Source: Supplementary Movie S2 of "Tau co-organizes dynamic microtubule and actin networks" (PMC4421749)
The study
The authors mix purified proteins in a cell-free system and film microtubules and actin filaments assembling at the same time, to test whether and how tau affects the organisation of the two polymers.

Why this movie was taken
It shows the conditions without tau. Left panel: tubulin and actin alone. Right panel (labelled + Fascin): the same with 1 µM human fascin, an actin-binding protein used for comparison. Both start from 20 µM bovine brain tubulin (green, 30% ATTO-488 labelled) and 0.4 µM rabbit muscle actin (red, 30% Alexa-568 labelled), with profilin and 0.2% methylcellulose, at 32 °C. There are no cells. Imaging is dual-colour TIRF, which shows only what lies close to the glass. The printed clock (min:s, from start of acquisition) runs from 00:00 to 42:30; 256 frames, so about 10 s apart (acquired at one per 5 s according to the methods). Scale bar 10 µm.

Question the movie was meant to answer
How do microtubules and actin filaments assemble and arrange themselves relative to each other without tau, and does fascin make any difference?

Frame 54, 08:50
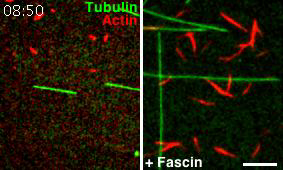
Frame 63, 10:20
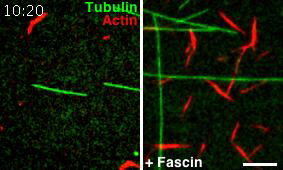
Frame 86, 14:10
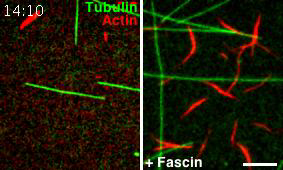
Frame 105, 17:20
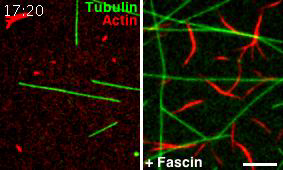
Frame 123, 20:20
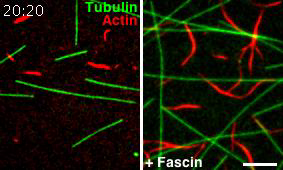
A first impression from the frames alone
Two rescues of one microtubule end occur at nearly the same lattice position, about 17 minutes apart. Seen: the first collapse stops by about 08:40 with the end near one place in the field. The same end regrows, collapses again and is shortest at 26:00. By eye from the sheets, the 08:30–08:50 and 26:40 end positions lie within about 1 µm of each other, although the other end has grown far away in between. Established: in other work, rescue has been linked to special lattice sites such as retained GTP-tubulin or repaired damage. Inference: the second collapse may have eaten back the regrown lattice and stopped at the boundary with the old lattice, or at a fixed surface contact. Two events could coincide by chance, and the 26:00 frame is not on the sheets.

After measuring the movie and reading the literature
A microtubule twice recovers at one spot
One microtubule end shrank about 19 µm, recovered, regrew, shrank again 17 minutes later and recovered about 0.3 µm (at most 1.2 µm) from the first place in the image; this is one pair of events, and whether a special spot in its wall or coincidence is responsible is untested.

Three things the interpretation needs are missing: a secure match of the two stops in lattice coordinates (tried, equivocal), many repeatedly collapsing ends (only one here), and a marker of retained GTP-tubulin or repair (absent).

What is seen is solid. In the panel without tau or fascin, one microtubule grows at both ends, 1.3-1.46 µm/min at the right and 0.53-0.68 µm/min at the left; the right end is probably the plus end (inference). That end twice shrinks at 16-20 µm/min from beyond the panel edge, losing at least 19 µm, and twice resumes growth. Its shortest positions are 73.9 px at frame 53 (08:40) and 72.8 px at frame 157 (26:00), 0.34 µm apart. Correction with the bright spot makes the gap smaller, but another microtubule suggests less drift. Extrapolating regrowth makes it larger: 1.2 µm raw, 0.85 µm corrected. All values are below the 2 µm refutation limit. The other end meanwhile advanced 9 µm.

Simple artefacts do not explain it. No seeds are described, the intensity does not double on the surviving side, and no actin sits at the tip; the microtubule crossing in event 2 is 4-5 µm away and absent in event 1.

Chance, a rescue-prone lattice element and a glass contact remain. A coincidence this close has about 1-3% probability under simple nulls, about 10% with the worst position estimate, and the pair was chosen after the fact. Event 2 slowed in its last two steps; event 1 did not until its last. Lattice texture allows about 1 µm of sliding between the events: some windows agree to 1 px, others do not correlate or give -6 px, and a control window gave a false 3 px shift. The vertical microtubule's lower end twice lost 2 µm and restarted 0.3 µm apart, but such short losses make closeness unsurprising.

So the count is one pair, on one of one end with two large collapses. No second case was confirmed in S3, S5 or S6; all contain tau constructs, and the search there was weak.

The paper's text, Figure 2 and supplement do not address rescue. The nearest paper opened, PMC3260198, shows rescue and slowing at engineered islands. What is left as new is one spontaneous recurrence without a known island or rescue factor; my searches were limited. Verdict: the coincidence of position is real; its cause is undecided, and chance is slightly the likelier reading.

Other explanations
Chance (about 55%): for, one post-hoc pair; against, nominal 1-10%. Fixed glass contact (about 10%): not excluded, image and lattice coordinates cannot be separated. Stable seed: unlikely, Methods start from free tubulin dimers and GTP and mention no seeds. Two-microtubule bundle losing one member: not supported, intensity left vs right of the stop is 167-179 vs 158-168 before event 1 and 135-163 vs 129-134 before event 2, never two-fold. Actin or crossing microtubule at the tip: no red object there in frames 50-55 or 154-159; the crossing microtubule is 4-5 µm to the left in event 2 and absent in event 1. Lattice sliding between the events: not excluded at about 1 µm. Consecutive texture windows between frames 54 and 122 give shifts of 0 or ±1 px (r 0.78-0.84), but frames 110-147 correlate poorly (r 0.42-0.47); directly comparing frames 53-64 with 120-132 gives +1 px (r 0.81) on one stretch, -6 px (r 0.46) on another, and r 0.16 overall. Across event 1 itself the best shift is -4 px (r 0.67).

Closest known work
Nearest opened: PMC3260198 (passages). Engineered GTP/GMPCPP islands slow shortening and trigger rescue at or in the island; no rescue in the GDP extension; its introduction cites antibody work placing rescue sites on GTP-like lattice. Same: rescue at a defined lattice place with slowing. Differs: the island was built deliberately; here no island is known and one stop position recurs. Left as new: one spontaneous pair without known rescue factor or seed. PMC13229199 (word search of the opened paper found no match; abstract read): spastin damage repaired by GTP-tubulin promotes rescue; needs an enzyme. PMC7280784 and PMC7423891 (abstracts only): CLASP repair and rescue; GMPCPP islands slow depolymerisation.

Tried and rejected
Seed, bundle, tip contact with actin or a crossing filament, and repeated frames. Loss detector in S2: both known collapses, a collapse of the upper-left microtubule, and a small item on the main microtubule at frames 13-21 that I did not inspect. The upper-left microtubule collapses once in view, so it cannot test recurrence; my automatic trace of it failed and is not used. Fascin panel: no large collapse in the kymographs made, but crowded. S3 tubulin panel: four small early items only, not inspected individually. Vertical microtubule: texture favours shrinkage over sliding clearly at frame 115 (r 0.93 at +1 px, -0.63 at -7) but only weakly at 95 (0.55 vs 0.36), and a no-event control gave a false shift of 3 px, so texture registration is good to about 1 µm only.

